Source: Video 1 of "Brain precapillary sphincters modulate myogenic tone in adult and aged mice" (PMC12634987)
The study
The authors use in vivo two-photon microscopy through a cranial window over the whisker barrel cortex of anaesthetised adult (15-30 weeks) and old (90-110 weeks) mice. They study the precapillary sphincter, a narrow segment joining a penetrating arteriole to a first-order capillary, under an acute rise in blood pressure (intravenous angiotensin II, about 8 min) and after laser ablation of the pericytes around it.

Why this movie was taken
It gives examples of electrical stimulation of the infraorbital nerve (20-s trains, 2 Hz) before and after the blood pressure challenge and after ablation, in one adult and one old mouse. It opens with a title card; on-screen labels give age and condition (e.g. "Old", "Post ablation stimulation"). The grey signal is probably FITC-dextran in blood plasma, showing the vessel lumen; frames are probably maximum projections of image stacks repeated over time. Clock in minutes, possibly restarting between clips; scale bar 10 µm.

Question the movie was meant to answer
Does vessel diameter at and around the sphincter change with stimulation, and does this differ between conditions or ages?

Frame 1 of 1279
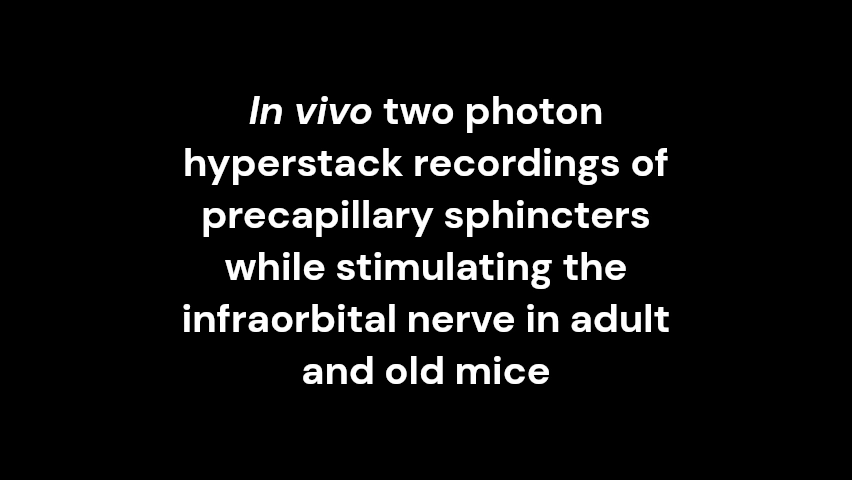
The precapillary sphincter is a short, narrow collar where a penetrating arteriole hands blood to its first-order capillary in the barrel cortex. Mural cells wrap it: smooth muscle on the arteriole, and contractile pericytes around the sphincter and the capillary beyond. Because flow resistance rises steeply as a lumen narrows, these cells can control how much blood and pressure reach the capillary bed. In earlier work, whisker-pathway activity made neurons, astrocytes and endothelium release dilating signals or conduct hyperpolarisation along the wall, so that mural-cell calcium fell and the vessel widened within seconds; rebound constriction sometimes followed.

Here, trains to the infraorbital nerve will drive that pathway through brainstem and thalamus, testing whether the sphincter still relaxes after an angiotensin II pressure surge, which should raise myogenic tone, and after its pericytes are ablated. Comparing an adult with an old mouse asks whether ageing, which can stiffen walls and weaken mural-cell signalling, limits that response. The plasma dye probably outlines only the lumen, so mural-cell action must be inferred from diameter.

No vessel is visible yet: the title card only announces sphincter recordings during nerve stimulation in adult and old mice, so resting tone remains unknown.

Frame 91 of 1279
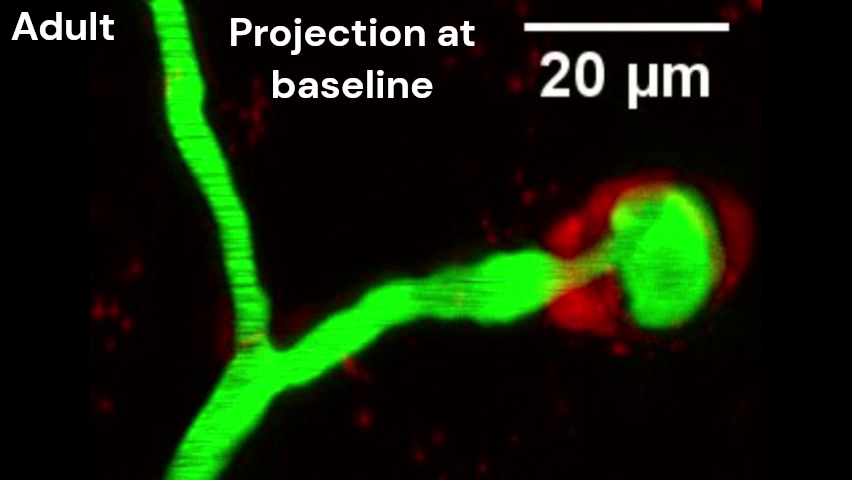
At rest, the adult's sphincter is holding tone: the lumen leaves the penetrating arteriole, seen roughly end-on and 10-14 µm across, through a neck only about 3 µm wide, then opens into a bulb of about 7 µm before the first-order capillary continues to a fork. By Poiseuille's law, a neck that narrow resists flow some 30 times more per unit length than the bulb, so this short collar probably takes up much of the local pressure drop. Mouse red cells, about 6 µm wide, must fold to pass it. Dark streaks across the plasma dye in the capillary and its branches are probably red cells excluding dye, so the vessel is perfused.

A second marker, probably a mural-cell reporter such as NG2-DsRed, labels cell bodies flanking the neck and a sheath around the arteriole. This corrects my earlier expectation of lumen signal only, though contraction must still be inferred from diameter. This baseline projection shows no stimulation response yet.

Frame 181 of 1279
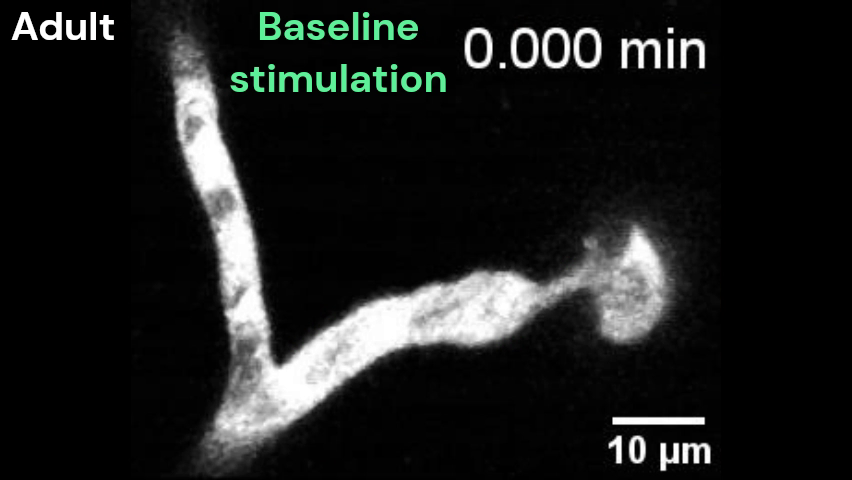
At the start of the adult's baseline trial the sphincter is still holding tone, and nothing yet shows a response to the nerve. The neck is about 2-3 µm wide against a downstream bulb near 7-8 µm, so the resting geometry matches the earlier projection. The small difference in neck width is within measurement error, and because resistance scales with the fourth power of diameter, the 30-fold estimate is only rough. The smaller, indented arteriole profile may reflect a different sampled depth, constriction, or both.

The labels confirm the branching: sphincter, first-order capillary, then two second-order branches. In one of these, about 4-5 µm wide, discrete dark gaps sit in the plasma dye, probably red cells passing in single file, so blood is getting through the tight neck. The mural-cell marker is no longer shown, so from here contraction or relaxation must be read from the lumen. The trial clock stands at 0.000 min and no stimulus mark is on screen, so this is the resting reference for any dilation.

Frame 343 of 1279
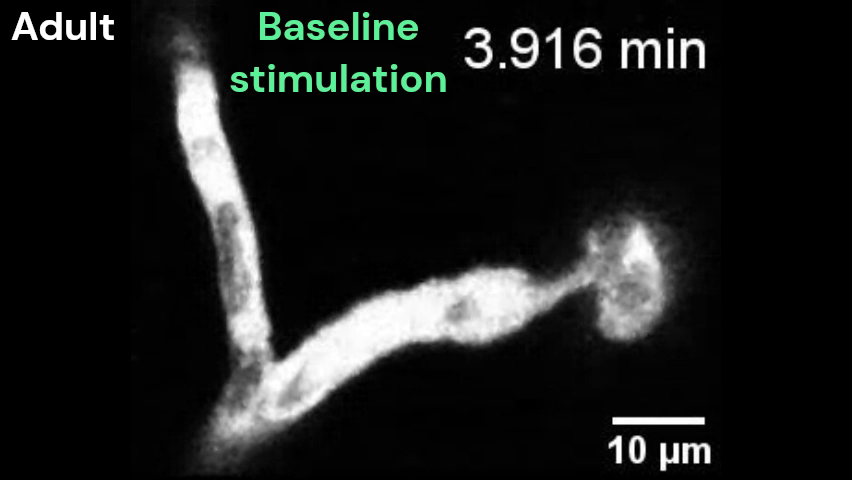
The adult's arteriole and sphincter both relaxed during the nerve train, then the arteriole tightened below its starting calibre before regaining resting tone, as expected for neurovascular coupling. The train is marked from about 0.35 to 0.57 min. Within it the arteriole filled out from an indented profile averaging 9.7 µm across to a rounded one of about 13.5 µm, and the sphincter neck widened from about 2.5 to 3.3 µm, which would cut its resistance per unit length by more than half. The bulb gained only about 0.4 µm. By 0.9-1.0 min the neck was back near rest. The arteriole undershot to about 8.8 µm from 1.1 to 1.5 min, recovered by about 1.75 min and stayed steady to 3.9 min.

Earlier work on these sphincters found a dilation of about a third followed by an undershoot 20-30 s after stimulation (PMC6971292). Mural-cell calcium probably fell and then rebounded, though calcium is not reported here. A focus shift is an unlikely cause, because the capillary's outline held steady and the change followed the train in two phases.

My suggestion that depth explained the small arteriole profile now looks weaker: the indentation vanishes with dilation and returns, so tone contributes. Changing red-cell gaps in the second-order branch show that it remains perfused.

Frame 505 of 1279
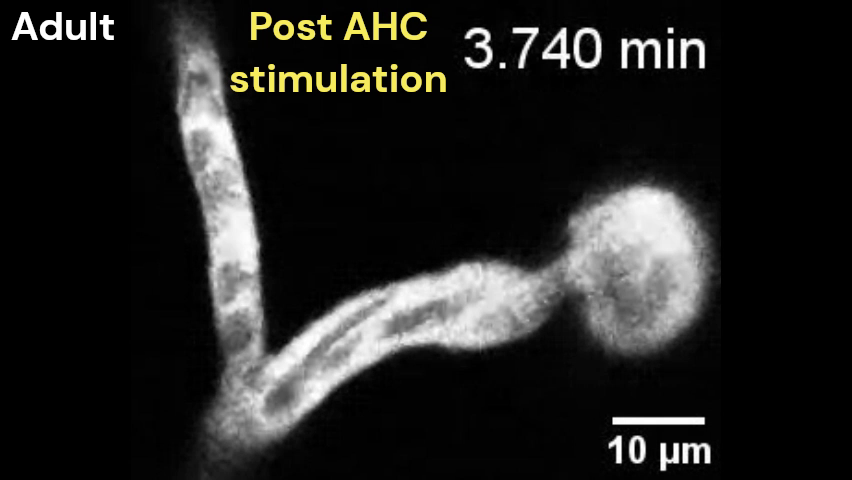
After the pressure challenge, the adult's whole inlet rests much wider. The new clip is labelled post AHC, probably acute hypertension challenge. Between trials the arteriole lumen has gone from an indented profile averaging about 9.6 µm to a rounded one of 15.7 µm, and the sphincter neck from about 2.5 to roughly 4 µm. The bulb (7.4 to 8.8 µm), first-order capillary (5.9 to 7.0 µm) and second-order branch (4.3 to 5.1 µm) are each about a fifth wider. This goes against my first note's expectation of raised tone. Overstretched smooth muscle may have lost myogenic force, pressure may still be high, or the vessel may be autoregulating to a later pressure fall. The wider capillaries suggest that an opened inlet now passes more pressure downstream, but lumen alone cannot settle this.

The nerve still dilates the arteriole, but less. With the train marked from about 0.33 to 0.64 min it widens about 7%, to 16.8 µm, then undershoots to about 15 µm near 1.0-1.2 min and returns slowly over the next minute or so. A vessel already this open has less room to relax. The neck varies without a clear trend. More numerous red-cell gaps in the second-order branch suggest, but do not prove, greater red-cell delivery.

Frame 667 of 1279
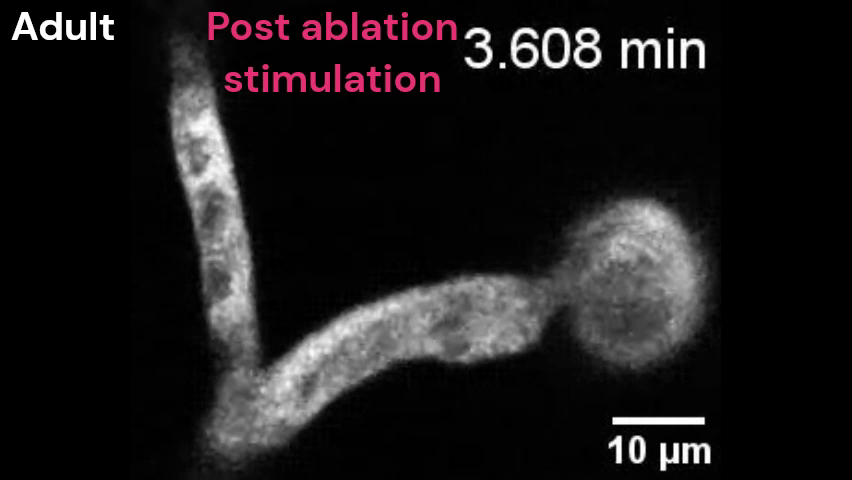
Ablating the pericytes has not visibly opened the adult's sphincter: the neck is still about 3.5-4 µm wide between an arteriole averaging 15.5 µm and a 9 µm bulb. Some of this narrowing may therefore be structural, set by endothelium and matrix. In earlier work the sphincter kept its narrow form under the relaxant papaverine and carried elastin and collagen (PMC6971292). Surviving mural cells or incomplete ablation could look the same, and tone was already low after the pressure challenge, so there may have been little active constriction left to remove.

The arteriole still gives a small two-phase response to the train, marked from about 0.33 to 0.64 min. It widens about 5%, to 16.2 µm, dips to about 14.6 µm near 0.9-1.15 min and is back at 15.4 µm by 1.65 min. The size is close to that before ablation, which fits arteriolar smooth muscle still relaxing and then rebounding without the ablated pericytes. No neck change can be resolved, so the sphincter's own responsiveness stays unknown.

Red cells still pass, with a dark streak running through the neck near 2.9 min and shifting gaps downstream. No dye halo appears, so the endothelial barrier seems grossly intact.

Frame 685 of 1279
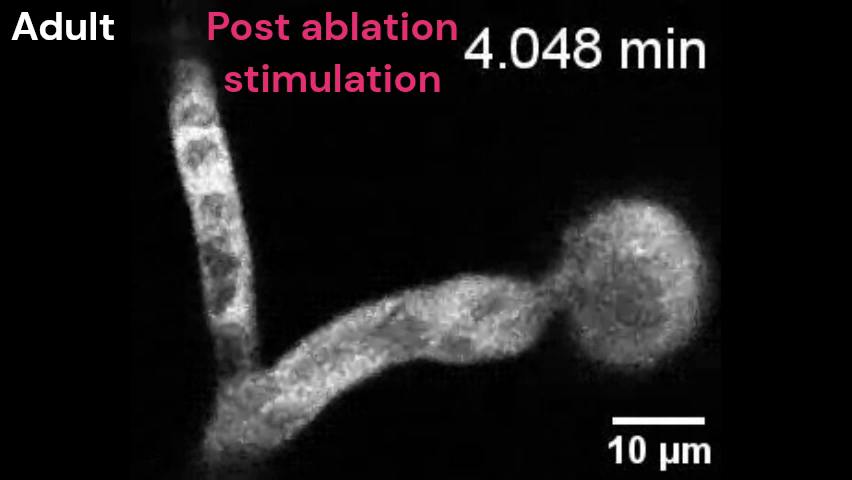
The adult's vessel has settled into a steady state after ablation, with no late dilation or constriction of wall or neck. The arteriole stays about 15 by 18 µm, the neck about 3 µm and the bulb about 9 µm. This is well after the train, so it tells us about resting calibre rather than responsiveness. A collar this stable fits my earlier idea of passive structure, but surviving mural cells holding constant tone would look the same.

Flow continues through that fixed resistance. Red-cell gaps in the second-order branch are rearranged at every sampled moment, and an elongated dark patch lies in the bulb at 3.96 min, probably cells that have come through the neck. Frames over a second apart are too slow to follow individual cells, so this shows perfusion but not speed or flux. The arteriole's darker core and brighter rim suggest red cells travelling centrally inside a plasma-rich layer, although projection could contribute.

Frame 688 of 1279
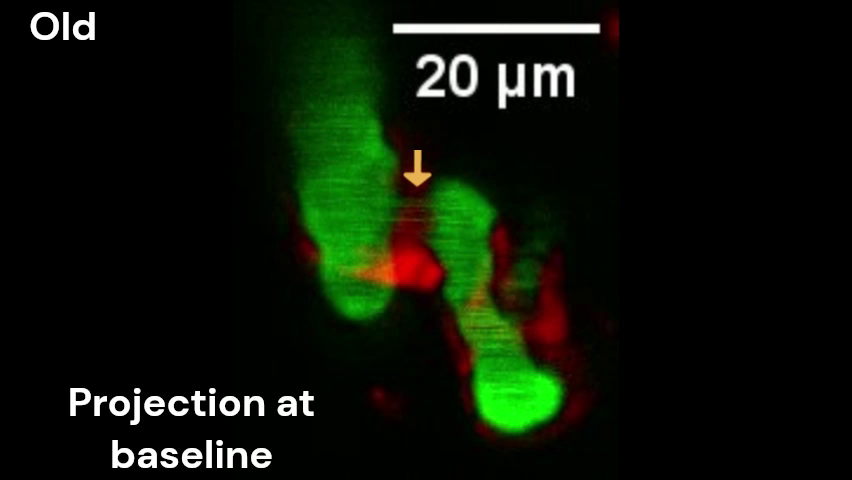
The movie now moves to the old mouse, whose sphincter also appears to hold a tight inlet at rest. The arteriole lumen, about 9 µm wide, joins a bulb of about 6 µm through a dim neck only around 2 µm wide at the arrow. The fourth-power rule would again make resistance per unit length tens of times higher in the neck, so the sphincter architecture persists at this age.

A strongly marked mural-cell body, probably a pericyte, sits in the crook beside the neck and sends a tapering process onto the arteriole, while fainter marker covers the neck itself. That places contractile cells where they could set inlet calibre, although active tone and fixed structure cannot yet be separated. Thin alternating streaks of dye across the neck are probably plasma passing between red cells during scanning, suggesting perfusion.

Patchy marker along the arteriole does not establish age-related cell loss, and no stimulation response is shown yet.

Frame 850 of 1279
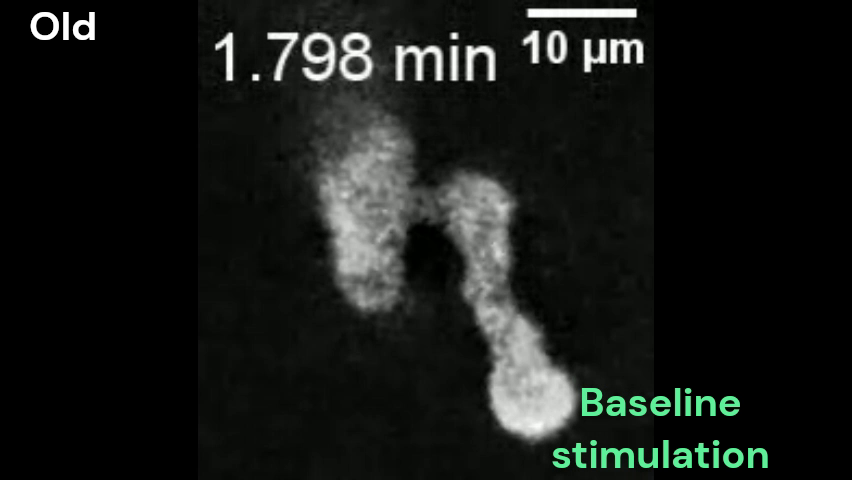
The old mouse's vessel answers the nerve weakly at best before the pressure challenge. Its arteriole lumen rests near 7.3 µm before the train, which is marked from about 0.35 to 0.55 min. It reaches about 7.8 µm by 0.55-0.7 min and falls to about 7 µm by 0.85-1.1 min. That order fits mural-cell relaxation followed by rebound constriction, but a change of about 7% is only a little larger than the scatter between moments. The bulb stays near 5 µm and does not widen.

The sphincter stays tight throughout. Its dye is so faint that its width, about 2-3 µm, cannot be followed reliably. The dye dims further during and just after the train and then slowly returns. This need not mean closure: the adult's neck also dimmed during its train while it widened, perhaps because more red cells displaced plasma. The better-filled neck at 1.80 min is a single moment and not a lasting reopening.

The second-order branch fades and returns from one moment to the next without a trend, which suggests intermittent red-cell filling more than steady drift in depth. Low dilator signalling, stiffer ageing walls or low perfusion pressure could each explain so small a response.

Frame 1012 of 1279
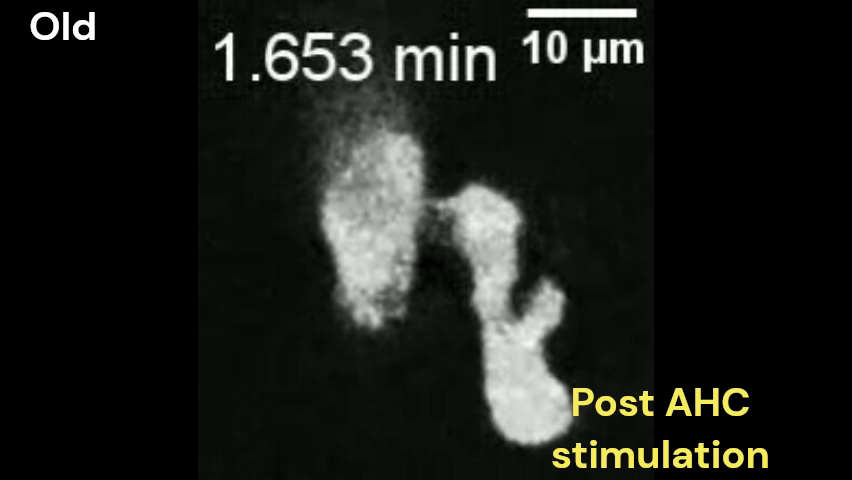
After the pressure challenge the old mouse's vessel dilates clearly to the nerve, more than it did at baseline. Its arteriole, near 7.3 µm through late baseline, now rests at about 8.7 µm, a gain of about a fifth against roughly 60% in the adult. Stiffer ageing walls or a smaller pressure load are possible reasons; this single vessel cannot separate them.

With the train marked from about 0.35 to 0.55 min, the arteriole widens about 13%, to nearly 10 µm, holds that until about 0.7 min, dips to about 8.3-8.7 µm near 1.1 min and settles near 9 µm. The bulb region expands and recoils with it, its lumen area rising about a fifth. Dye brightness changes little over this time, so the widening is not a display effect. Relaxation and then rebound of mural cells is the simplest reading, and it shows that this ageing vessel could still dilate.

The neck holds only a strand of dye, about 2-3 µm wide, in the first moments, then dye spans nearly 4 µm during the train and stays close to that afterwards. Because it does not narrow again with the arteriole, shifting red cells or a small depth change could explain this as well as sphincter relaxation. The second-order branch disappears and returns independently, probably through intermittent red-cell filling.

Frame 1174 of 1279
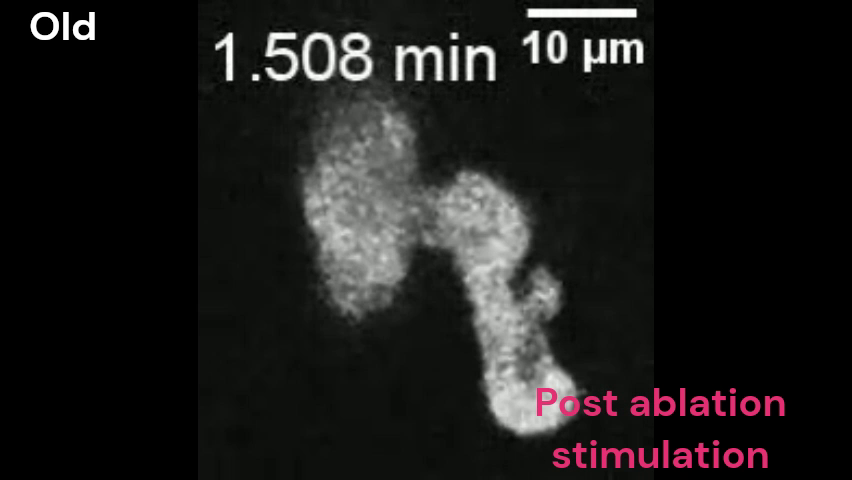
Removing pericytes appears to have opened the old mouse's sphincter region, suggesting that they were holding active tone there. The neck stays about 3.5-4 µm wide to the end of the post-AHC trial, but after ablation it is about 5 µm or slightly more, and the bulb has gone from about 6 to 7-8 µm. The arteriole gains only about 1 µm and the narrowest capillary segment below the bulb about 0.5 µm, so the opening is mostly local. It would cut resistance per unit length in the neck roughly threefold or more. In earlier work pericyte ablation also dilated capillaries, more so in aged mice (PMC9547063). The adult's neck barely opened here, perhaps because its tone was already low. A change in depth between trials could contribute, though dimmer dye should not enlarge the lumen.

The arteriole still seems to dilate slightly. With the train marked from about 0.35 to 0.55 min it goes from 10.0 µm to about 10.5 µm by 0.4-0.7 min and is near 10.1 µm by 1 min and after. That is less than half the relative change before ablation, and only about twice the later scatter. No neck change stands out.

Shifting dark patches near the fork are probably red cells, so perfusion continues, and no dye halo suggests gross leakage.

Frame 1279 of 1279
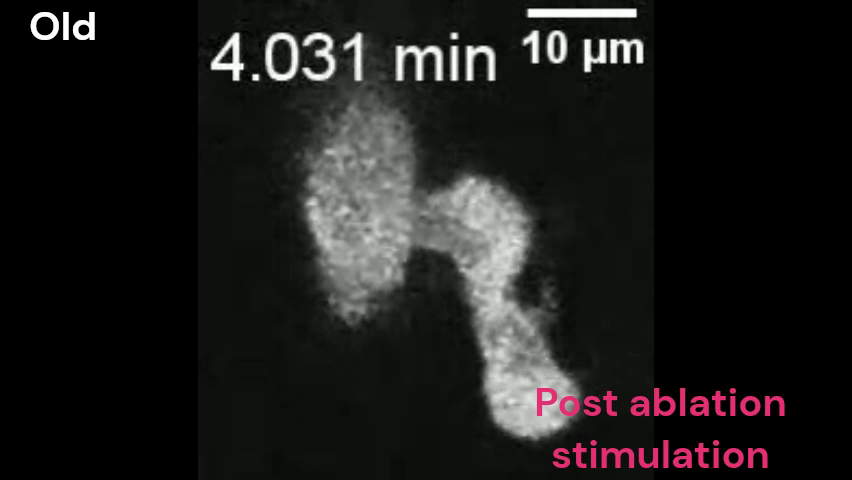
The old mouse's sphincter stays open to the end of the trial, with no sign of regaining tone. From 1.5 to 4.0 min the neck holds near 5 µm, the arteriole near 10 µm and the capillary below the bulb near 4 µm, with only flicker between moments. That is what I would expect if the contractile cells at the neck had been lost and the wall now sat at a passive calibre set by pressure and matrix. Fully relaxed survivors would look the same. The stability argues against drift within this trial, but not against a depth change between trials.

Blood still passes: at 4.03 min a dark tongue runs from the neck into the inner curve of the bulb, probably red cells turning the bend. The second-order stub repeatedly dims and recovers, then nearly vanishes, probably from intermittent red-cell filling or slight focus changes, since the neighbouring capillary holds its width.

With one mouse per age, the contrast with the adult's little-changed neck is only suggestive.

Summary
The precapillary sphincter is a tight inlet through which a penetrating arteriole feeds its first-order capillary. Mural cells can adjust its calibre, and because resistance rises steeply as a lumen narrows, small changes there probably matter for capillary flow and pressure.

At baseline, the adult's arteriole widened during the train from about 9.7 to 13.5 µm and its neck from about 2.5 to 3.3 µm. The arteriole then undershot to 8.8 µm at 1.1-1.5 min and recovered. After the pressure challenge it rested at 15.7 µm, the neck near 4 µm and the capillaries about a fifth wider. The train took the arteriole to 16.8 µm and then to about 15 µm. After ablation it went from 15.5 to 16.2 to 14.6 µm, with a steady 3.5-4 µm neck.

The old mouse's arteriole changed marginally at baseline (7.3 to 7.8 µm). After the pressure challenge it rested at 8.7 µm and dilated to nearly 10 µm, with an undershoot. After ablation the neck held near 5 µm or slightly more, and the arteriole went from 10.0 to about 10.5 µm. Red-cell shadows suggest continued perfusion in both mice.

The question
Yes, diameter changes with stimulation, most clearly at the arteriole. The adult dilated by about 35-40% at baseline (clip ending at frame 343), about 7% after the pressure challenge (frame 505) and about 5% after ablation (frame 667), each time followed by an undershoot. Its sphincter dilated clearly only at baseline, by about a third.

The old mouse's arteriole dilated by about 7% at baseline, close to the scatter (frame 850), about 13% after the pressure challenge (frame 1012) and probably about 5% after ablation (frame 1174). Its sphincter was too dim at baseline to judge, and no later neck response was secure. The adult's loss of response after pressure therefore was not repeated in the old mouse. A weaker baseline response in age is possible but not established: there is one mouse per age, and resting calibre shifted between trials, which changes the room left to dilate.

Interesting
First, the adult's neck survives ablation (frame 685), while the old mouse's looks wider (frame 1279). The adult collar may be partly passive structure, or mural cells may remain. Confidence is moderate for the calibres and low for an age effect. Imaging mural-cell loss and then abolishing tone with calcium-free solution and a vasodilator would separate these.

Second, the adult's neck seems shorter when the arteriole enlarges. The stretch narrower than 4.5 µm falls from about 7 to 4 µm during the baseline train and is about 2.5 µm after the pressure challenge. Earlier work also saw sphincters shorten during stimulation (PMC6971292). Confidence is low to moderate, because widening alone shortens a stretch defined this way. Three-dimensional lumen reconstruction during graded pressure would test it.

Third, red-cell gaps in the adult's second-order branch become somewhat more numerous after the pressure challenge, about 8 per 100 µm at baseline, 11 after pressure and 10 after ablation. Wider inlets may admit more cells, or slower flow may crowd them. Confidence is low, because gap counts are not flux and the dark fraction hardly changes. Fast line scans of cell speed, flux and haematocrit, with arterial pressure recorded, would distinguish these.

